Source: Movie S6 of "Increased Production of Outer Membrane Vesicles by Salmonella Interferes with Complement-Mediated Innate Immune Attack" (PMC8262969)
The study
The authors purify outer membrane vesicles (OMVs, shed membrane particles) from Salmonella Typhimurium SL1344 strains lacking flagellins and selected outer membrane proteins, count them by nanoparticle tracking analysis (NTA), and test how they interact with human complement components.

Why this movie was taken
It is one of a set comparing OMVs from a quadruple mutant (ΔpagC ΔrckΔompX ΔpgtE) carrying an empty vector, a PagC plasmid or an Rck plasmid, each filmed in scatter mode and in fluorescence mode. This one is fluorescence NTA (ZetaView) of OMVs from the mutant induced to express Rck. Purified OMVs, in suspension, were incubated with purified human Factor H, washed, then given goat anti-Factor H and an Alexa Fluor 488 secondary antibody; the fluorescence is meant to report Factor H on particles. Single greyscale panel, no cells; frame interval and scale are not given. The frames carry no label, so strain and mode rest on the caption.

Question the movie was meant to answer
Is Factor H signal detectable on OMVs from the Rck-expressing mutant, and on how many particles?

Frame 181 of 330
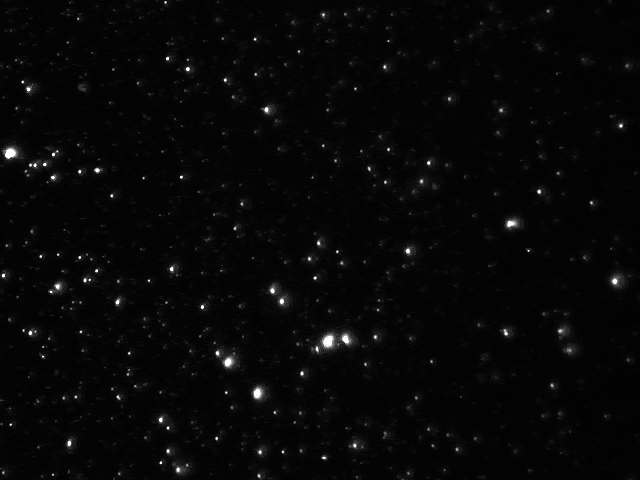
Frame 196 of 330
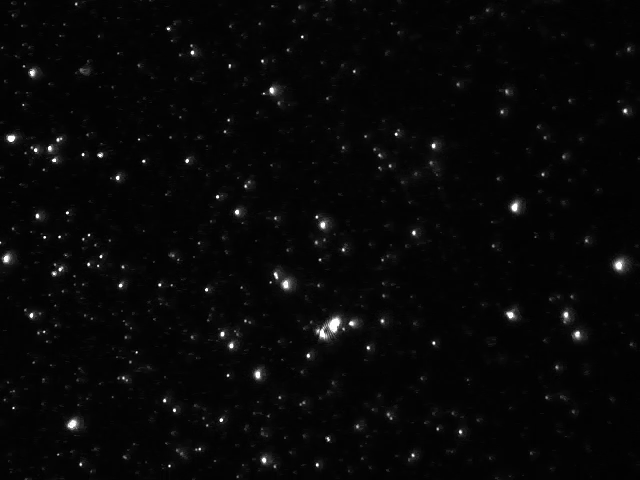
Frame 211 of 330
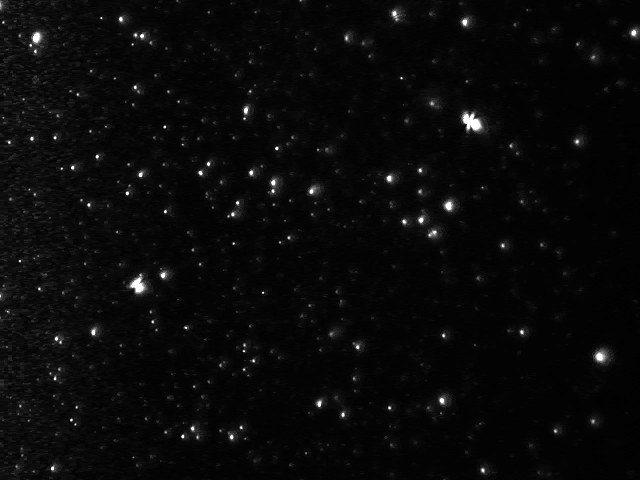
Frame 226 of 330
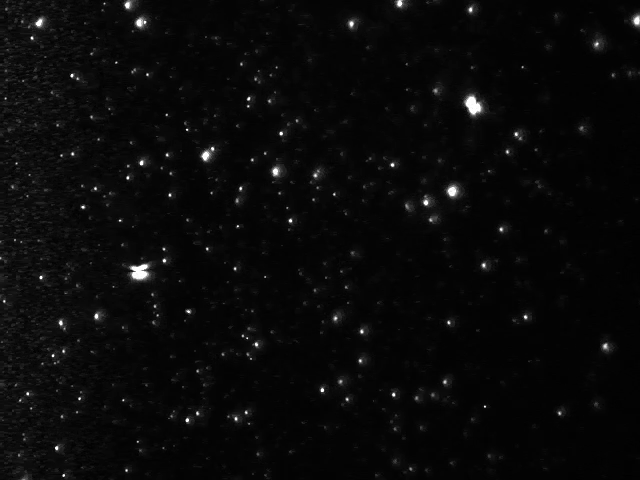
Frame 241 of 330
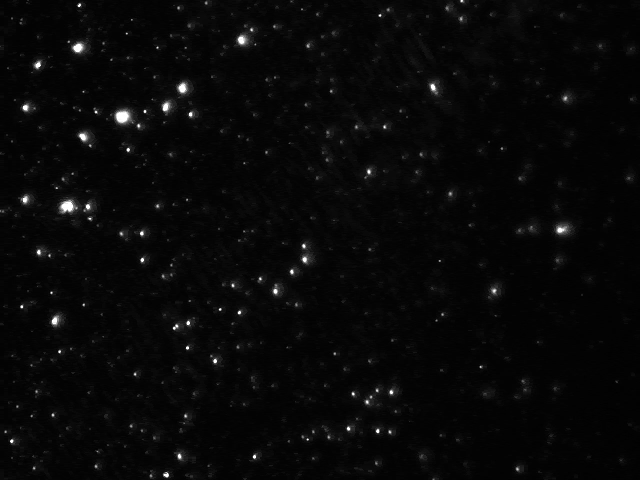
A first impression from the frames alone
Fringes and changing star or cross outlines in a movie captioned as fluorescence. Seen: fine parallel stripes cross the space between the brightest member of the row and its weaker left neighbour at 196-197 and are gone later. At the next position two bright objects change independently between notched, star-like, four-lobed and stacked-lobe outlines. Established: separate fluorophores emit incoherently, so short-lived fringes between neighbours are not expected from Alexa 488, whereas laser light scattered by two nearby bodies does interfere. Inference: at least some light is scatter, from filter leakage, a wrong mode or exchanged captions, so a bright particle here is not automatically a Factor H-positive vesicle. A stationary optical pattern is less likely because the two objects at one position change separately.

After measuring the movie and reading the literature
Supposed fluorescence movie behaves like scattered laser light
Particles in the movie captioned as Factor H fluorescence twinkle and change outline as laser-scattering bodies do, while its companion captioned as scatter is steady, so in two of three movie pairs the captions and the optics disagree; why is untested.

The movie asks whether Factor H sits on vesicles carrying Rck. That needs each bright dot to be fluorescence. What would settle this, the acquisition metadata or unlabelled vesicles behind the same filter, is not available, so the cause stays untested.

The first reader's observation is real. Stripes appear between neighbouring bodies from about frame 185 to 199. In 1 of 4 frames measured, 185, they follow the line joining the bodies; in the other three, including 196-197, the automatic fit missed the gap and did not match. The stripes alone are therefore suggestive. At 211-239 both named bodies pass through lobed and slit outlines independently, as tumbling aggregates do in laser light.

The stronger evidence is the population. Unsaturated particles twinkle independently in S1, S5 and S6 (block-median jitter 0.28, 0.28, 0.34) and are steady in S2, S3 and S4 (0.11, 0.12, 0.07). All 66 blocks of the first group exceed all 66 of the second, though the true sample is six movies. For the vector pair this agrees with the captions. For PagC and Rck, 2 of 3 pairs, it is reversed. At matched flux, moderate and bright particles keep the split.

Several measurements cut the other way. Saturated bodies in S5 are mostly steady and its outlines intermediate; S5 twinkling does not grow with brightness as in S1 and S6; the dimmest S6 particles are near S3; S4's dark background differs from S2 and S3. Fading is steeper in S2-S4, as bleaching would give, but S5 and S2 are close. So I hold that much of S6's light is scatter (85%), and that an exchange of files in both pairs is the likeliest single cause (55%). A missing filter in S5/S6 with a longer shutter in S2/S3 is the main rival. Individual particles are not classified, so I do not claim that any given dot lacks Factor H.

Fig. 6B uses green stills matching S5 and S6. In the captioned order my counts give 17, 84 and 83% at one threshold but 57-88% for Rck across thresholds, so they only loosely match the published 15, 80 and 79%. If files were exchanged, those two values would exceed 100%. More particles in the PagC and Rck fluorescence than in the vector would remain, and the Western blots of Fig. 6A do not depend on NTA. Nearest opened paper, PMC6707283, uses the same ratio with controls. What is new is only the caption mismatch; the optics are ordinary.

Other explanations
(1) Filter absent or leaking in S5 and S6, with S2 and S3 truly scatter: about 25%. For: explains S6 alone; a longer shutter in S2/S3 would smooth flicker and cannot be tested. Against: S2 and S3 lack the flicker of S1 scatter at equal flux.
(2) Mixed light, fluorescence plus scatter leaking mainly from larger bodies: about 12%. For: dim S6 particles (0.176) lie near S3 (0.136). Against: unsaturated S6 particles of moderate flux twinkle at 0.36-0.54.
(3) Sample difference, rounder particles in S2/S3 than in S5/S6: about 4%. Against: captions say the same preparations in two modes; not testable here.
(4) Compression, sharpening or cuts: about 2% for flicker and outlines, about 10% for the stripes alone, since codec texture at 4 px along the axes exists in every movie and the axis test matched in 1 of 4 frames. Outlines change between cuts, and S2, S3, S4 lack this.
(5) Fluorescence of tumbling aggregates: about 2%. Against: slits in saturated cores and steady S4.
(6) Lamp flicker or fixed pattern: about 0; cross-particle correlation about 0.

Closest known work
Nearest opened: PMC6707283, passages: immunolabelled vesicles counted in fluorescence over scatter mode, 500 nm long-pass filter, higher camera level in fluorescence, isotype controls. Same ratio; differs in instrument and label, and the passages read do not use flicker or fringes to verify mode.
PMC8262969, source, opened: same movies read as Factor H fluorescence; optical signature not reported.
PMC8508895 and PMC11477862: search hits, not opened. No direct match for scatter flicker in NTA, from one query.
What is left as new: only the mismatch between captions and particle optics in 2 of 3 pairs here. Laser speckle from irregular bodies is textbook optics.

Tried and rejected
Pair-axis fringe test: matched 1 of 4 frames. Fourier stripe detector: dominated by codec texture in all movies, so presence or absence of stripes in the other movies is not established. A Gabor version and the first statistics script returned nothing. Outline solidity: not discriminating, since touching bodies and defocus rings in S2/S3 score low too. Halo asymmetry: right-sided in all six, no mode marker. Crowding as cause of jitter: the densest movie, S2, is among the steadiest. Total light per position as bleaching test: too noisy in S4.

